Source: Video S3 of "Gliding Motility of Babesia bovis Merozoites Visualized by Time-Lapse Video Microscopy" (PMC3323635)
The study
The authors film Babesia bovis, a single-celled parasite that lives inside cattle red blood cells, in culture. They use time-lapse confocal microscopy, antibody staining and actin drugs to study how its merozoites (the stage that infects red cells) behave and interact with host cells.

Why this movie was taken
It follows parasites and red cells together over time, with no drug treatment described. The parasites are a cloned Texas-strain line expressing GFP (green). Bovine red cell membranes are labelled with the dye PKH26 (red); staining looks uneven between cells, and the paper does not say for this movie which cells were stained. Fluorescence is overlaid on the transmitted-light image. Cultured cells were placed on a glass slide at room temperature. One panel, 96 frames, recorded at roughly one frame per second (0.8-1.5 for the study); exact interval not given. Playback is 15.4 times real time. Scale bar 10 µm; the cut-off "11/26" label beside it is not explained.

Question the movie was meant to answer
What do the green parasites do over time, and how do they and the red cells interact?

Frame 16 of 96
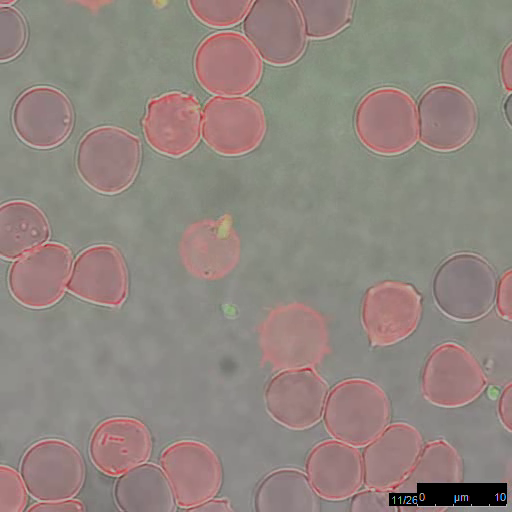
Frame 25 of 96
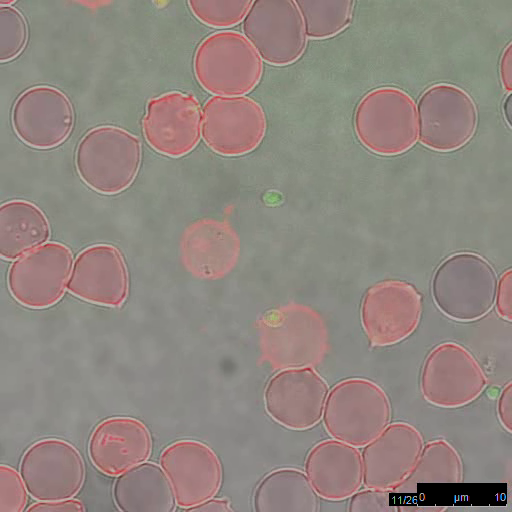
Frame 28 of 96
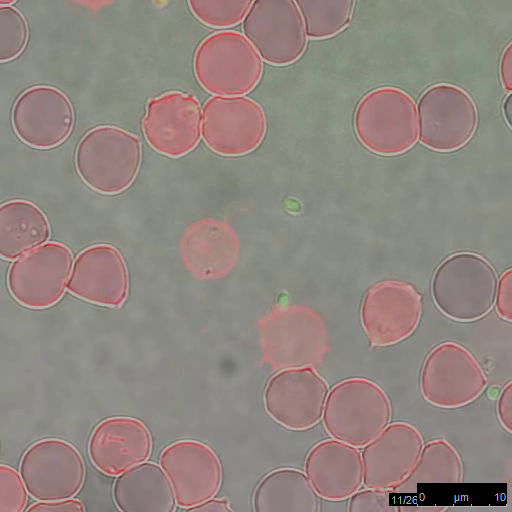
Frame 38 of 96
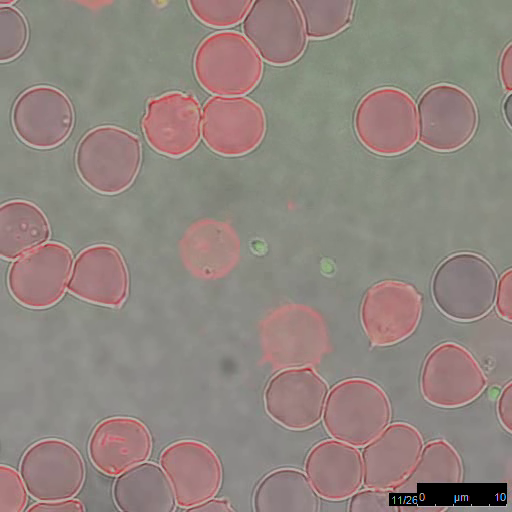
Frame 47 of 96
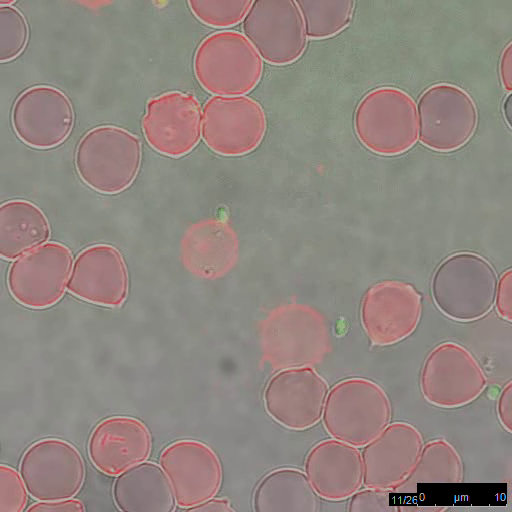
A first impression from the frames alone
Freed merozoites glide many micrometres over the slide before invading. Frames: after leaving the host, both merozoites travel for tens of frames at about 0.4-1 µm per frame. Their smooth paths become nearly opposite in the same medium while settled cells stay still. Knowledge: gliding is well known in Toxoplasma tachyzoites and Plasmodium sporozoites, but blood-stage merozoites have often been thought to reach a red cell passively. Inference: sustained substrate-dependent gliding fits best, so a Babesia merozoite may search for hosts actively instead of relying on chance collision. No motor is tested here.

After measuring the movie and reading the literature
Freed Babesia parasites glide before meeting red cells
After bursting out of a cow red blood cell, two of two Babesia parasites travel about 30 micrometres, later moving across and against a drift that carries loose debris, which is the source paper's own main result, and only one of the two clearly enters a new cell.

Two Babesia bovis merozoites leave a lysing bovine red cell and move about on the slide. The first reader saw sustained gliding and asked whether these blood-stage parasites seek hosts actively. The movement is real in 2 of 2, the reading is right, and it is the source paper's headline result. This movie itself tests no motor.

At 0.111 µm per pixel, the upper merozoite covers 29.4 µm in frames 17-53 (median 0.77 µm per frame) and the lower 29.7 µm in frames 12-62 (median 0.50). Paths are smooth (turn cosine 0.82-0.98), and headings change from nearly parallel to nearly opposite (velocity cosine about -1). Body axis follows heading within a median of 9-18 degrees. Registration drift is at most 0.4 px, and the same parasites once arrested give steps near 0.55 px.

One red membrane fragment acts as a passive tracer. It stays put in frames 31-41, then is carried right at 1.02 µm per frame with ragged steps. Flow therefore exists and is as fast as a merozoite, and early headings lie partly along it: speed and the first stretch alone would prove nothing. Later, both merozoites travel 110-113 degrees away from the drift. Flow cannot easily explain that, though the fragment's height is unknown.

Two points of wording need repair. Only 1 of 2 is clearly internalised, the upper, from about frame 54. The lower indents its final cell at about frames 65-67 but is on the rim at frame 96, with red signal falling; slow or failed entry is possible. The journey also includes contacts: the lower merozoite touches a spiky ghost and its own emptied host and leaves both.

Similar movement occurs in 3 of 4 other movies: S1 (2 of 2 freed merozoites), S2 and S4, where some parasites stay local. S5 cannot test it.

Fig 4 is this movie. The paper also shows helical rotation, MSA-1 trails and loss of motility in cytochalasin D and jasplakinolide, and notes attachment to several cells before invasion. B. divergens merozoites also roam, and a 2026 review describes gliding in Plasmodium merozoites, so the contrast with passive merozoites has faded.

Active gliding is about 95% likely here. Motor dependence comes from the paper. 'Search' holds only as active travel that yields contacts; attraction is untested. Release of lysed ghosts is a weak lead from one parasite.

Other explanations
1. Bulk flow: about 2%. For: rightward drift of about 1 µm/frame in frames 42-65, and early headings of U (2 deg) and L (-33 deg) partly along it. Against: opposed headings later, motion across the drift, and a fragment that stays put while the parasites move in frames 31-41; the fragment may be stuck or at another height. 2. Brownian motion: under 1%. Turn cosine 0.82-0.98 against fragment step correlation 0-0.1. 3. Stage drift or tracking error: under 1%. Registration drift no more than 0.4 px; arrested parasites give about 0.55 px steps. 4. Pull by membrane tethers to ghosts: about 2% as the main cause; possible briefly at egress and contact, but long runs go away from both ghosts. 5. Directed attraction to intact cells: an add-on to gliding, not testable from two tracks; contacts with two empty ghosts argue against fine long-range discrimination.

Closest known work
Nearest: PMC3323635 (opened, source): same movie, same claim, plus drugs and trails; nothing of the main finding is left as new. PMC6148197 (opened at passages, B. divergens, 2018): free merozoites move about 3 µm/s in all directions 'searching' for an erythrocyte; other species, faster, no helical movement discerned. PMC12872469 (opened at passages, B. divergens, 2026): cytochalasin D blocks escape from the RBC; ASP3-knockdown merozoites glide over and contact several cells but rarely complete invasion; here parasites are untreated. PMC13212327 (opened at passages, 2026 review): reports Yahata et al. 2021, Plasmodium merozoites glide on suitable substrates (0.6 and 1.1 µm/s); Yahata itself was not found or read. PMC8379152 (opened at passages, B. bovis isolation): only the citation of the source came up. Left as possibly new: contact with and release of lysed ghosts, seen in one parasite.

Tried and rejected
Stage drift, flow, Brownian motion and tracker jitter were measured and rejected. An automatic re-track of the red fragment locked on to the host's membrane stalk and was discarded; fragment figures use hand-picked a check detections. The parked fragment lies 0.18 µm from U's path at frame 28, which could mean it was caught on a trail; one event, not pursued. The stationary green cell is a poor long-term control (17 px net creep). L has a weak detection at frame 42 as it meets its host, so the track holds its position there.

